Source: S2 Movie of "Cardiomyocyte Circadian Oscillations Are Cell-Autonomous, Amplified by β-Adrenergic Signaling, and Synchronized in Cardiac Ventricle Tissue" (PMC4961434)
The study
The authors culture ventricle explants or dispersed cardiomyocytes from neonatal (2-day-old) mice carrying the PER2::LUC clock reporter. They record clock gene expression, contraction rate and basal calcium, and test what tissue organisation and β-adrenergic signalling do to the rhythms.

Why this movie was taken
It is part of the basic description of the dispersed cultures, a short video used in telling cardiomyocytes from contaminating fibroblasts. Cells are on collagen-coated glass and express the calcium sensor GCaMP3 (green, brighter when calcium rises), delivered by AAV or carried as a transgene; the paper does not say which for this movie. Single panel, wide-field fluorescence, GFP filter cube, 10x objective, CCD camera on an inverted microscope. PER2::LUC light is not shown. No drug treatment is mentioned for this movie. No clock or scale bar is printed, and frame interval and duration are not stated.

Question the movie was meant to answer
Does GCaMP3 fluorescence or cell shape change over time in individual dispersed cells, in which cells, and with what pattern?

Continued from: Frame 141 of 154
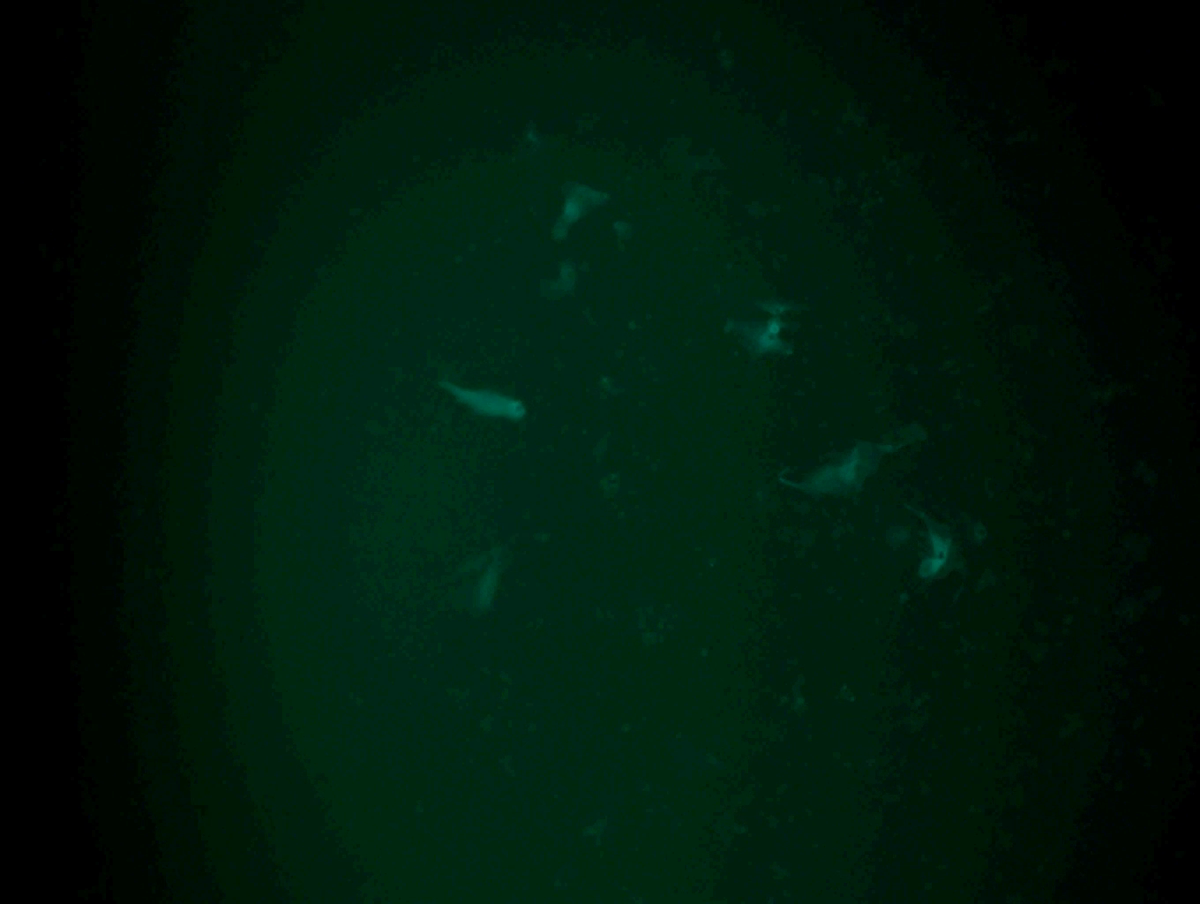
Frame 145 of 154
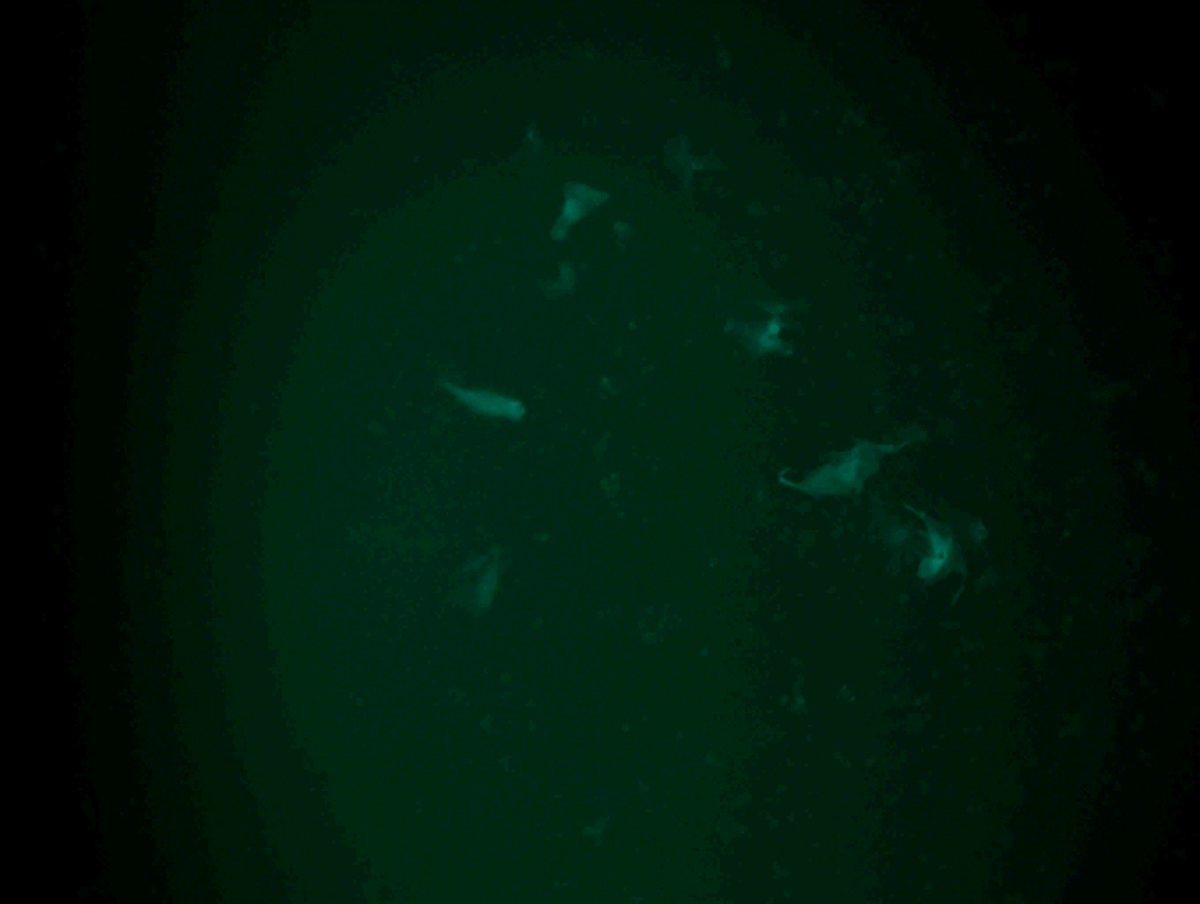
The coupled pair raises cytosolic calcium again almost as soon as it had begun to clear it. The cell with long curved processes and its angular neighbour brighten over two frames, 142 and 143, dip slightly, and start another rise now. The bout had not ended: this was a brief trough between transients, with fast rise after slower decay again fitting triggered release from the sarcoplasmic reticulum.

The faint area between the two returns with them, in keeping with a coupled bridging cell. The hooked tip and the neighbour's thin processes reappear where they were before, so they regain signal without resolvable shortening.

The triangular cell ends a rest of about ten frames with a sharp transient at the last frame. Its faint branched partner becomes clear in the same frame, after a slight rise the frame before, so this is a calcium rise in both cells, as in their earlier joint transients. It may start in the branched cell, though the sampling is too coarse to be sure. The spindle cell fires at 143 and is fading again, and the faint spread cell completes another rise of its own rhythm.

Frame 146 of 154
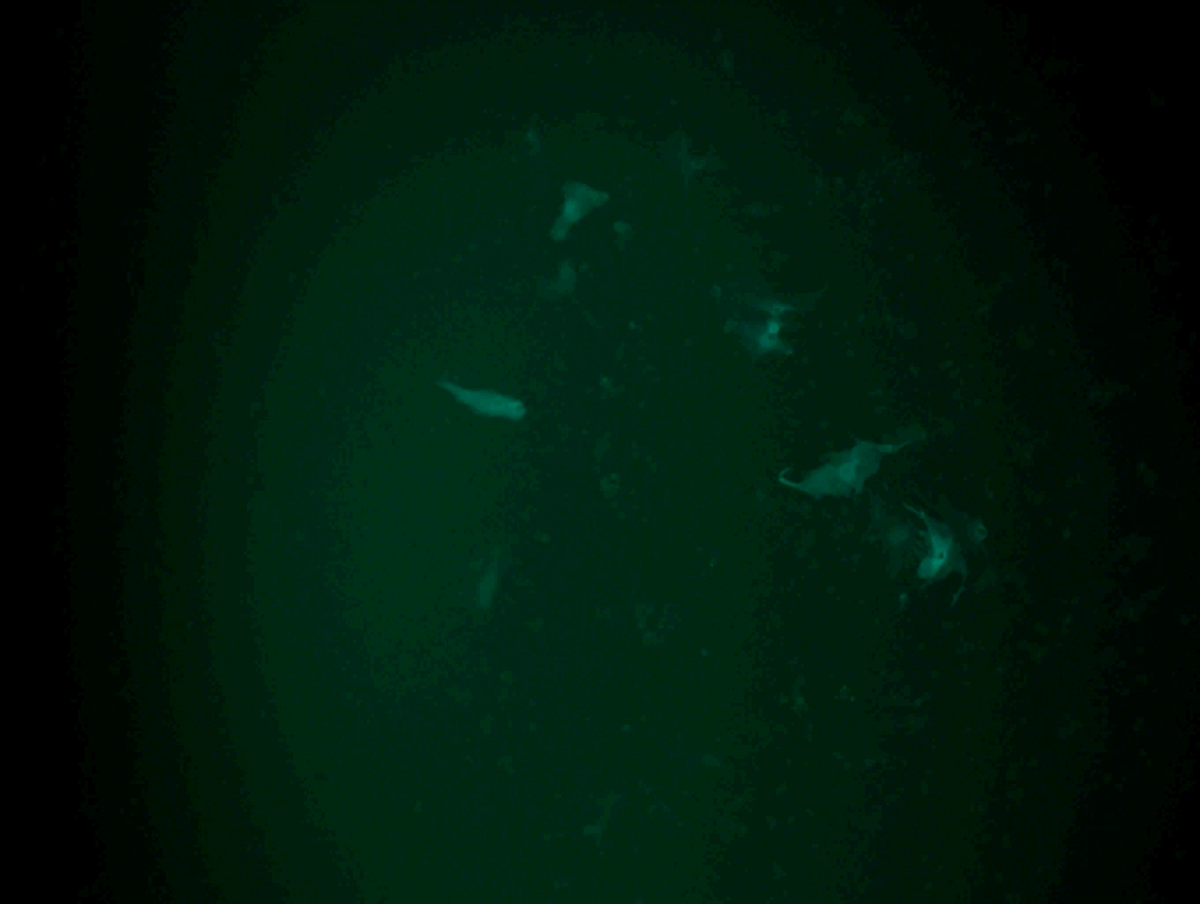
The coupled pair keeps its cytosolic calcium high, the cell with long curved processes and its angular neighbour finishing the small rise begun one frame ago. Release has probably not yet given way to clearance. The hooked tip and the neighbour's processes stay in place, so shortening is still unresolved.

The faint spread cell loses its thin side region and keeps a dim core. The drop arrives when its four-frame rhythm is due for a trough and is about as deep as earlier ones, so calcium clearance is the likely cause; the background around it brightens in the same frame and may hide the weakest edges further.

The faint branched cell and the triangular cell have just passed their shared peak and begin to fade slowly, as after their earlier transients. The arms of the larger angular cell brighten now, one frame behind the triangular cell, the order seen before. The spindle cell rises above its local background, three frames after its last transient, so it has probably fired again, although the background step adds to its apparent gain.

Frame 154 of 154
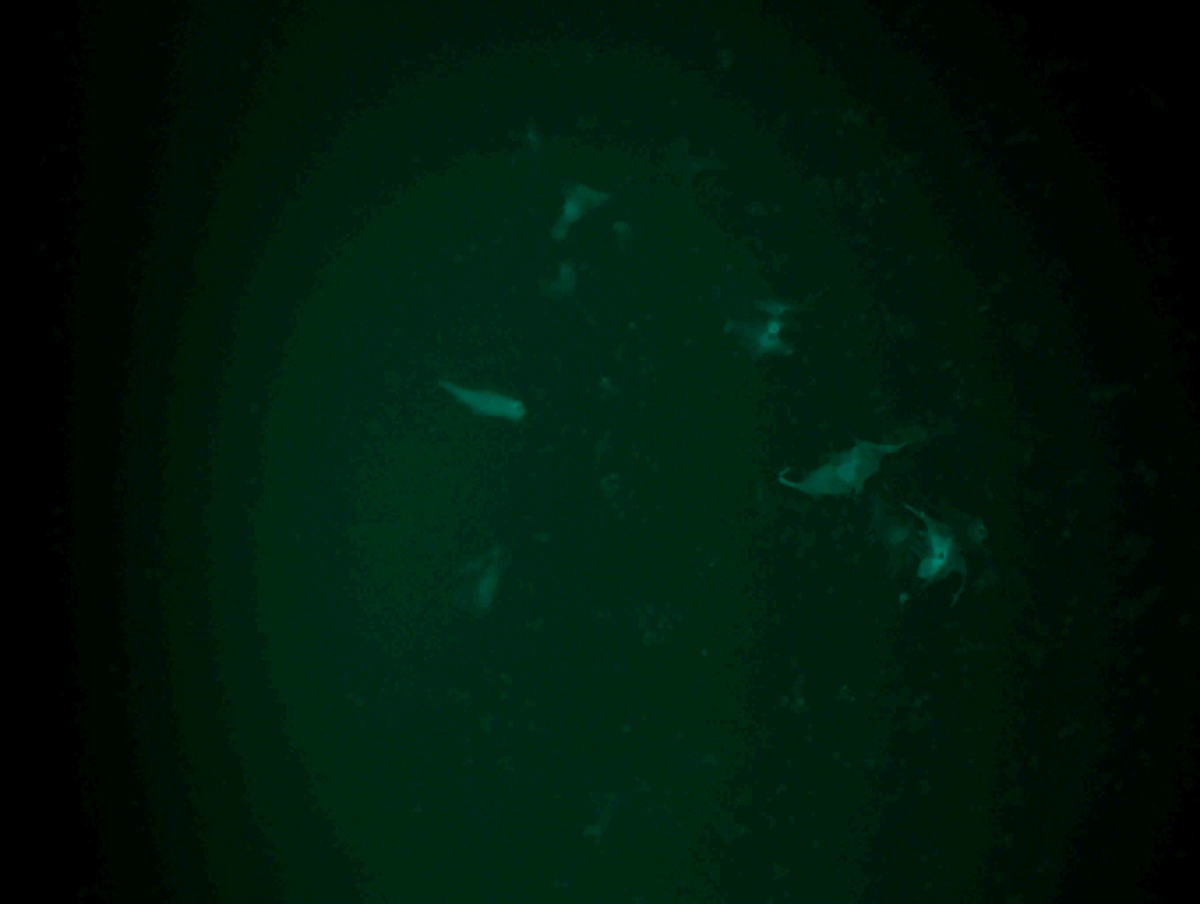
The coupled pair ends the movie firing fast, with cytosolic calcium kept high. The cell with long curved processes and its angular neighbour dip slightly at frames 147, 150 and 153 and rise after each dip, so a new release comes about every three frames, before SERCA and the exchanger can bring calcium down. The bright phase is therefore a train of stacked transients and does not need sustained elevation. The hooked tip and both cell bodies stay fixed.

The other cells also keep their own timing. The spindle cell rises at 149 and 153. The triangular cell fires at 150, with its faint branched partner one frame ahead. The faint spread cell brightens at 147, 150 and 154 while the pair stays bright, which confirms that its rhythm is independent.

Several cells thus show repeated calcium transients, some alone and some in coupled groups, which favours cardiomyocytes in each. Without resolved shortening identity is not proven. A small compact cell near the triangular one stayed steady throughout; it could be a fibroblast or a resting myocyte.

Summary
In beating cardiomyocytes generally, depolarisation opens L-type channels, the entering calcium releases more from the sarcoplasmic reticulum, and SERCA and sodium-calcium exchange clear it. Most of the brighter dispersed cells here showed GCaMP3 transients that fit this cycle, rising in one or two frames and fading over several. No clock is printed, so times are frame numbers. The cell with long curved processes and its angular neighbour fired together every three or four frames, stopped after 33, fired from 43 to 57, gave one isolated transient at 73, rested until 105, then fired in a run to the end with a trough at 141. The spindle cell fired alone, first every five to thirteen frames and later every three or four. The triangular cell fired with a faint branched neighbour, every five to eight frames, then every three from about 77 to 109, then more slowly. The faint spread cell kept a four-frame rhythm and missed a beat near 72. Crowded release and GCaMP3's slow unbinding explain the plateaus. Slow background fading probably reflects bleaching or lamp drift.

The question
The movie answers the fluorescence part clearly. GCaMP3 rises and falls repeatedly in at least six cells, plus dim ones connected to them, in four separate rhythms: the pair's group, the triangular cell's group, the spindle cell and the faint spread cell. Frames 72–80 show the cleanest transient in the pair, 27–28 in the spindle cell, 11–12 in the triangular cell and its partner, and 69–75 the faint spread cell's missed beat. Their different timing rules out lamp or compression as the cause. No shortening is resolved: the hooked process fades and returns in place, and any movement of the pair's bodies at a transient is well below one pixel. Repeated transients favour cardiomyocytes in all these cells; steady cells could be fibroblasts or resting myocytes.

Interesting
First, excitation seems to travel through cells that are barely visible. The pair and a faint area between them rise in the same frame, and a distant faint branched group follows one frame later. Likewise the faint branched cell leads or matches the triangular cell, and the arms of the larger angular cell follow about one frame after it. In other cultures fibroblasts can connect cardiomyocytes electrically (PMC3123623). The first link is convincing, the last moderate. Connexin-43 staining, carbenoxolone, or ablating a dim cell would test it.

Second, each group keeps its own pace, and the paces change in opposite ways: the triangular cell fires fastest and the spindle cell speeds up while the pair rests. Local pacemakers are the likely reason; isolated mouse cardiomyocytes elsewhere also differ widely in beat interval (PMC8178324). The cause of the pauses is unknown. Voltage recording, then ryanodine or nifedipine, could separate unstable pacing from store leak.

Third, a faint patch at the curved cell's far process and a small compact cell near the triangular one do not cycle with their active neighbours. They may be fibroblasts, though confidence is low for such dim cells. Troponin and vimentin staining of the same cells would check.

